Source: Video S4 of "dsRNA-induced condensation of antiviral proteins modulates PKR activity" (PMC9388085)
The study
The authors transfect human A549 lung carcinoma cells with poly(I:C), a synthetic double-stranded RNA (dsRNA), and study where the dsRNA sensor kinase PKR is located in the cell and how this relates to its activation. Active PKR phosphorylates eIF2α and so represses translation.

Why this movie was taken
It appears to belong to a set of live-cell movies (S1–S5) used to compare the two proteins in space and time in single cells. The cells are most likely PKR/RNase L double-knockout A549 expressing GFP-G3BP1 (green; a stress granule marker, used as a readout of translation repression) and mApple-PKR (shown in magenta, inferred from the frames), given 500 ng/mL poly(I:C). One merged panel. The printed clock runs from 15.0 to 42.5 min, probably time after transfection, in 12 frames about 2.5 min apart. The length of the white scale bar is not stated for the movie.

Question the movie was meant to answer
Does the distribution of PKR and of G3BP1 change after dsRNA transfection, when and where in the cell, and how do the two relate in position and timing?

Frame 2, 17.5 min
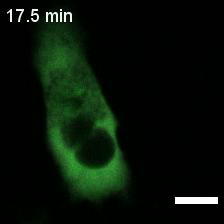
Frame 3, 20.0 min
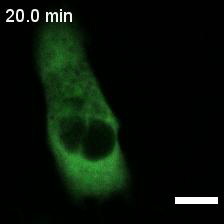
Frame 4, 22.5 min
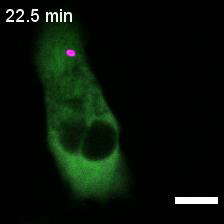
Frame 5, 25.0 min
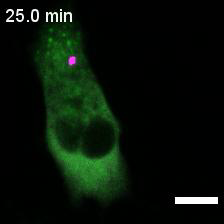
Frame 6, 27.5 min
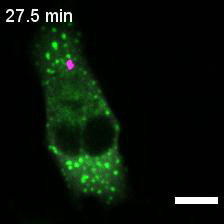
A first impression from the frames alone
One PKR cluster appears within a frame and drains dispersed PKR from its own arm first. Seen: no cluster at 20 min and one intense cluster at 22.5 min. Dispersed mApple-PKR in the arm is down by about a fifth at 22.5 min and a third at 25 min, while G3BP1 there is almost unchanged and PKR beyond the nucleus is at first unaffected. G3BP1 is still smooth when the cluster appears. Known: one long dsRNA can bind many PKR molecules. Inference: a single local dsRNA release event captures PKR faster than the rest of the cell can resupply it, so the cell briefly has a PKR gradient. The movie does not show whether captured PKR is more active or held away from eIF2α.

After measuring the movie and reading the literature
One RNA-sensor cluster drains its own neighbourhood first
In 4 of 7 cells clearly, once a cluster of the double-stranded-RNA sensor PKR appears at one end of the cell, the dispersed PKR near it falls, relative to a second protein, more than PKR at the far end, before or as stress granules start.

What cannot be tested comes first. The movies are merged, compressed and partly saturated, with unlabelled RNA and apparently one optical section. They cannot prove that the PKR lost from the haze is the PKR in the cluster, that one RNA release event occurred, or that resupply is slow.

What is seen: PKR, a kinase that senses double-stranded RNA, is spread through the cytoplasm at 20 min, with one cluster in the long arm at 22.5 min. In the fifth of the cell nearest to it, dispersed PKR falls by 20% and then 33% at 25 min, while G3BP1 falls about 6%. The PKR/G3BP1 ratio in the farthest fifth barely moves. The ratio at 25 min rises from 0.65 beside the cluster to about 1.0 beyond 25 um. Pasting the cluster into the earlier frame and recompressing does not cause the drop; injected gradients are recovered. The first reader's observation is confirmed for this cell.

Across seven cells in six movies the larger near-side fall is clear in four (main, sm02, sm03, sm05), weak in two (sm01 bottom, sm07) and not beyond noise in one (sm01 top). Two caveats count against it. In raw PKR signal only main and sm02 are clear; in sm03 and sm05 both ends first fell about equally, so those rest on the G3BP1 ratio. And the cluster does not always arrive at full size: in sm02 it grows over eight frames.

At the first frame with granules, granule cover rose more in the near than in the far third in 7 of 7 cells, narrowly in sm01 top; in main the middle third rose as much. Granules near edge foci are already the paper's result (Fig 5C). I withdraw the idea that they begin where free PKR is lowest: in raw signal that failed in three cells.

The best reading is a local sink, as Zappa et al. proposed without, in the passages read, measuring a gradient. A crude model needs PKR mobility of about 0.15-0.6 um2/s, slow for a soluble protein, for a point, spread or burst sink alike. Ribosome binding or RNA entering over one side could explain it.

All six main figures were viewed. Fig 5B shows a dimmed haze in a cell with a focus, without comment in the text read; no gradient is plotted. The SI Appendix was unavailable. What is left as new is modest: a short-lived near-to-far fall in dispersed PKR. Raw two-channel 3D data with labelled RNA, plus FRAP of the haze, would settle the cause.

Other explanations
(1) Cluster drifted in from another plane: cannot be excluded with one section; but haze had not been drained before and drained progressively after. About 0.1 for the appearance; does not explain the gradient.
(2) dsRNA entering over one whole side, with many small PKR complexes that merge, so the sink is spread: the authors cannot exclude distinct entry sites, and a spread sink fits the profiles about as well in the model. About 0.15-0.2.
(3) G3BP1 redistribution, not PKR loss, makes the ratio gradient: rejected for main and sm02 (raw red falls near only), but may contribute in sm03 and sm05, where far G3BP1 drops 4-13%. About 0.05 for main, 0.25 for those two.
(4) Compression, saturation or chroma artefact: paste-and-recompress control at most 0.3%. About 0.02.
(5) Focus, thinning, movement or bleaching: near G3BP1 flat and far end stable in main. About 0.03.
(6) Local loss or quenching of mApple-PKR: untested; the cluster gain makes it less likely. About 0.03.

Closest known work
NEAREST, opened: PMC9388085 (source). Same foci, timing, and granules starting near the focus; whole-cell haze dimming visible in Fig 5B. Left as new: the near-to-far fall of dispersed PKR before or at granule onset.
PMC9086502 (Zappa et al. 2022, opened by passages): PKR clusters as molecular sinks, FRAP half-life 3.9 s with about 50% recovery, eIF2a not enriched. Same sink idea; no measured haze loss or gradient in the passages read.
PMC11234502 (review, opened by passages): both views of foci; no gradient in the passages read.
PMC4280541 (abstract only): PKR on ribosomes.
Searches on ASC specks and condensate depletion gradients gave no matching PKR result. Local depletion round a strong sink is expected from general diffusion physics.

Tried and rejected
'Granules begin where free PKR is lowest': withdrawn. Compression artefact: not reproduced by paste-and-recompress. Red haze as pure GFP bleed-through: rejected in main, red falls while green is nearly flat. Haze recovery after granules: not claimed. Mass balance: order of magnitude only. Second cluster in sm07: no clear gradient. sm02 mobility estimate failed, empty far bin. Single-value mobility of 0.5 um2/s replaced by a range after varying the sink.

